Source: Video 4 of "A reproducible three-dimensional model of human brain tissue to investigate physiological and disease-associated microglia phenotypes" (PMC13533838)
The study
The authors aggregate neurons, astrocytes and microglia, each made separately from human induced pluripotent stem cells, into three-dimensional cultures (3BTMs) and examine the state and behaviour of the cells, in healthy and Alzheimer's disease-modelling conditions.

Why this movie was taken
It is part of the live imaging of microglia inside the cultures. The microglia carry membrane-bound eYFP (shown in grey), which outlines cell bodies and processes; other cells are unlabelled. Cultures of about 3 months were held in agarose at 37 °C and imaged by two-photon microscopy as z-stacks with 1 µm steps. Single panel, 13 frames, about 50 s apart, clock from 0.00 to 10.03 min. The scale bar length is not stated for the movie. Unsure: the caption describes unperturbed, baseline imaging, but the main text cites Video 4 for a focal laser injury (about 9 µm wide) and Video 3 for baseline. No injury site is marked in the two frames seen.

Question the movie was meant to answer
What, if anything, do the microglial cell bodies and processes do over about 10 min, and where in the field?

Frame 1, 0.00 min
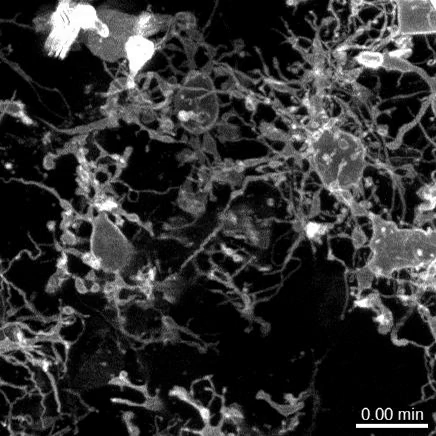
Microglia, the brain's resident immune cells, share this tissue with human neurons and astrocytes. In living brain, microglial bodies stay largely in place while actin-driven processes extend and retract, sampling synapses and nearby cells. ATP and related nucleotides leaking from damaged cells draw those processes in through purinergic receptors such as P2Y12. Membrane-bound eYFP outlines only the microglia, so the dark spaces between their branches are not empty; they probably hold neurons, astrocytes and matrix.

At this moment the microglia are mostly ramified: several large cell bodies carry branched arbors, and fine processes cross the spaces between them. Their surfaces vary, though. Some processes are long and thin, while those around the tapered cell body in the close-up are thick and beaded, with bulbous ends and small membrane rings. These rings could be ruffles, macropinocytic or phagocytic cups, or loops seen in cross-section. Bright spots and curved membranes within other cell bodies are probably endosomes, phagosomes or infolded surface. Two very bright microglia at one edge already bear thin membrane veils, a comb-ridged fan on one and a smooth, dimmer sheet between them; they may be ruffling, or stressed and dying, but that is a guess.

I see no clear lesion, and no ring of processes converging on one point. The next ten minutes should show whether the processes survey in all directions or gather at one site, as they would after focal injury.

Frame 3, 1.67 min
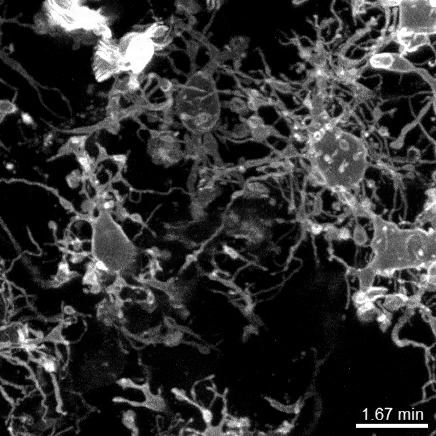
The microglia are surveying from fixed positions, remodelling the ends of their processes within a minute while their bodies and main branches hold still. Above the tapered cell, one branch end spreads into a broad sheet, then becomes a flatter, pointed web. Below the oval cell, a folded membrane swells into a rounded, ruffled lobe as a neighbouring lobe thins and fades. Yet the thin process with a small loop, between these cells, barely changes. This split probably reflects fast actin turnover at the tips, with microtubules supporting the stable shafts.

Membrane inside or over the bodies also shifts: the oval cell's bright spot dims, and a large ring becomes clear on the wide cell at the edge, perhaps a closing ruffle or macropinosome.

The very bright bodies throw out fans in changing directions, which weakens my guess that they are dying; the fans' comb-like ridges may be movement between z-slices. Extension and retraction are scattered, so nothing yet suggests attraction to an injury.

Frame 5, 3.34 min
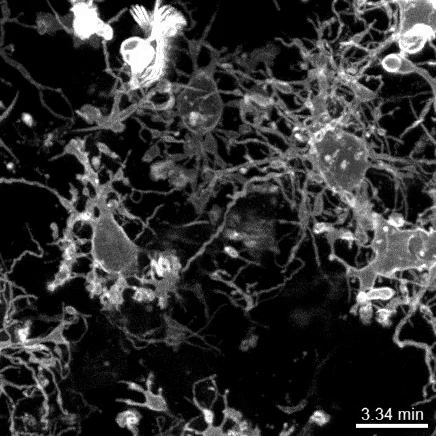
The microglia keep surveying independently, and the tapered cell now shows how local this is. At its base, open loops and branches give way to compact, bulbous lobes, and a ruffled cluster forms on one flank. A web farther out spreads into a broad sheet, then draws back, with thin, faint filaments ahead of its edge. Actin is probably being redistributed within one arbor. Below the oval cell, the ruffled lobe breaks into smaller lobes farther along, yet the looped thin process persists.

Over the oval body, a folded ring opens into an arc, then becomes a compact bright spot. This could be a cup closing into a macropinosome, or a ruffle on its surface.

The ring on the wide cell hardly changes, so my closing-ruffle idea looks less likely than a longer-lived vacuole or infolding. The very bright microglia swing and reshape their fans around bodies that stay put, shifting by only about an eighth of a body width, so they are anchored cells with active veils rather than migrating ones. No processes from several cells converge, so injury attraction remains unsupported.

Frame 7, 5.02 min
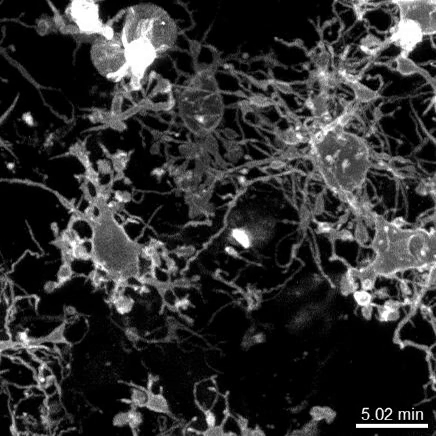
The microglia keep taking down and rebuilding local membrane specializations about as fast as we can sample them, without shifting their arbors toward one site. The tapered cell's flank cluster opens into branches and loops, while a ruffle swells on its opposite flank and becomes a web. Above its body, a narrow branch end spreads into a sheet, then splits into lobes. Such switching suggests actin assembling and collapsing separately in each branch.

Below the oval cell, the ruffled lobe shrinks to a small remnant while a second lobe beside it broadens toward the central gap, ending in a bright, curved edge. A thin process from the large spotted cell advances by the first sample, then holds.

One very bright microglia largely replaces its fan with two smooth, dimmer, balloon-like lobes while its body stays in place. These could be spreading veils or large blebs; a similar smooth sheet lay beside this cell at the start, so they are no new sign of stress or death.

A hazy membrane patch in the central gap folds and compacts into a bright body, perhaps a process tip or debris, or one coming into the imaged depth. Neighbouring processes do not converge on it, so it does not yet look like an injury focus.

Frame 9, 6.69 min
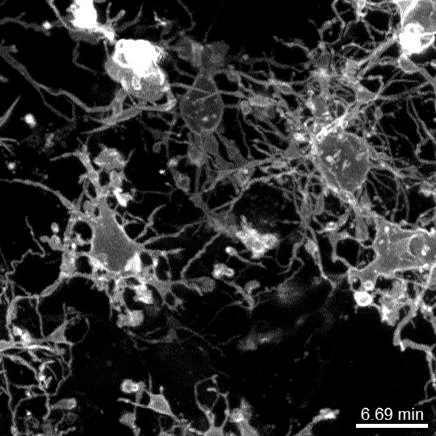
The microglia now extend longer processes as well as reshaping their tips. The oval cell's broad lower lobe, which had spread toward the central gap, narrows into a trunk that advances into it and appears to meet the bright body there. That body unfolds from a compact spot into a ruffled, many-lobed mass, so it looks more like living membrane, probably a process end, than debris. Overlap in depth could still mimic the join.

The tapered cell sends a thin, straight process toward the same trunk, while a bulb-ended process lengthens at its base. On its other side, a link to the neighbouring arbor appears within one sample, perhaps by rapid extension or by moving into the imaged depth.

The very bright cell's balloons collapse into fans, then a compact body with one veil. This reversibility favours motile protrusions over dying blebs, though it does not exclude stress.

Two neighbours now reach toward the gap, but the spotted cell's arbor does not turn toward it, so chance contact during surveillance remains as plausible as attraction.

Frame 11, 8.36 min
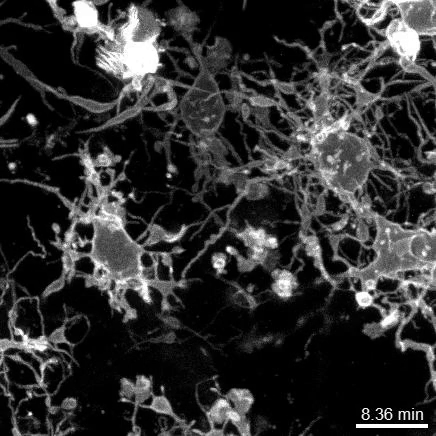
The microglia give up contacts about as quickly as they make them, which fits surveillance better than a sustained response to injury. The oval cell's trunk thins within one sample and is nearly gone by the next, so its apparent contact with the bright mass was brief. On its opposite side, the same cell extends a lobed process away from the gap.

The tapered cell's link to the neighbouring arbor breaks within one sample, drawing back to a short bulb; the same branch then reaches out again and stops just short of the neighbour, so it seems to probe that spot repeatedly. The bulb-ended process at its base shortens. Meanwhile, one branch broadens into a triangular web with a curved, ruffled edge, probably driven by local actin assembly.

The beaded process that has crossed the gap since the start holds its course past the bright mass rather than ending there, so a stable shaft lies among fast-changing tips.

That mass opens into separate lobes, and beside it a second ruffled body grows from a cup into a rosette. A faint haze lay there a sample earlier, so it may have risen into the imaged depth. Both are probably process ends; nothing encircles them as a lesion.

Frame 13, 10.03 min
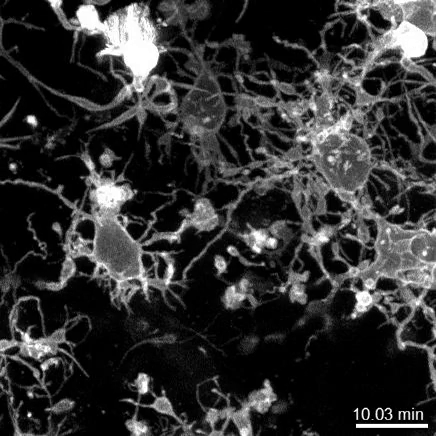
The microglia finish the ten minutes as they began, with stable bodies and rapidly reshaped processes, which fits baseline surveillance. The tapered cell gathers the branches and loops above its body into a ruffled rosette, then a bright, compact mass. Toward the gap, its triangular web narrows into a shaft whose tip forks and opens into a broad, folded lobe, while the web at its base gives way to thin, finger-like branches. One cell thus builds, compacts and thins membrane at once, probably through locally controlled actin.

In the gap, the rosette flattens into a ragged sheet, then becomes lobes joined by a thin stalk to branches beside the wide cell, supporting my reading of it as a process end. A separate lobe swells nearby, but the beaded process holds its course.

Several bulbous ends now occupy the gap, yet similar lobes reshape near the lower cells, and none close around a common target. Weak attraction cannot be excluded, but a focal injury response is not shown.

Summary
Microglia survey brain tissue by holding their cell bodies in place while actin-driven processes probe nearby cells. The bodies here barely move from 0.00 to 10.03 min, while their branch ends change between samples about 50 s apart. The tapered cell shows this best: beaded branches at 0.00 become compact lobes by 3.34, open loops by 5.02, and a bright mass above the body plus a forked, lobed process toward the central gap by 10.03. The oval cell extends a trunk into the gap near 6.69 and loses it by 8.36. Some shafts persist throughout, such as the beaded process crossing the gap, probably supported by microtubules; its parent cell is uncertain. The very bright cell switches from fans (3.34) to balloons (5.02) and back (8.36) around an anchored body, which favours active protrusions over dying blebs. Lobed ends become more prominent in the gap from 5.02.

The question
The movie answers it well when set beside the study's Supplementary Video 1. Cell bodies stay nearly in place, while process ends extend, retract, spread and compact across the field, with no net movement toward the gap. Video 1 shows the same field, with the oval, spotted and very bright cells recognisable, around a fresh ring-shaped lesion. Bulbous ends there advance from all sides, close in over about 6 to 8 min and fill the site. Net inward motion here averages near zero; there it is strong and sustained. Since no lesion is visible here, this movie almost certainly precedes that injury and records baseline surveillance. Lobed ends do collect in the gap at 8.36 and 10.03, raising its membrane signal about 1.5-fold, against about fivefold in Video 1. Weak local attraction therefore remains possible, but a focal injury response does not fit.

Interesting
First, lobed process ends become more conspicuous late, both in the gap and on the lower cells (8.36, 10.03), before any deliberate injury. This could be a response to imaging light or ATP, or chance. Some lobes follow a faint haze, and a dim body at the field's lower side fades early, so a slow shift in imaged depth may contribute. I am moderately sure of the change, unsure of its cause. In rat brain slices, directed outgrowth to damage needs P2Y12 but surveillance does not (PMC5783715), so blocking P2Y12 while varying laser power and scoring lobes in three dimensions would test it.

Second, the very bright cell alternates comb-like fans with smooth balloons, perhaps switching between actin-rich veils and pressure-driven blebs. I am sure the shape changes, but the comb ridges may come from motion between z-slices. In Video 1 this cell keeps its body and extends a long process toward the lesion, so it is probably alive. Faster single-plane imaging with an actin reporter, plus a death dye, would separate these.

Third, the wide cell keeps a large membrane ring from 3.34 to 10.03, while surface ruffles remodel within a minute; thin membrane folds become visible beside it late. It may be a phagosome, vacuole or deep infolding. I am fairly sure it persists, but not what it is. Fluid-phase dextran, a pH-sensitive cargo and a lysosome marker would identify it.

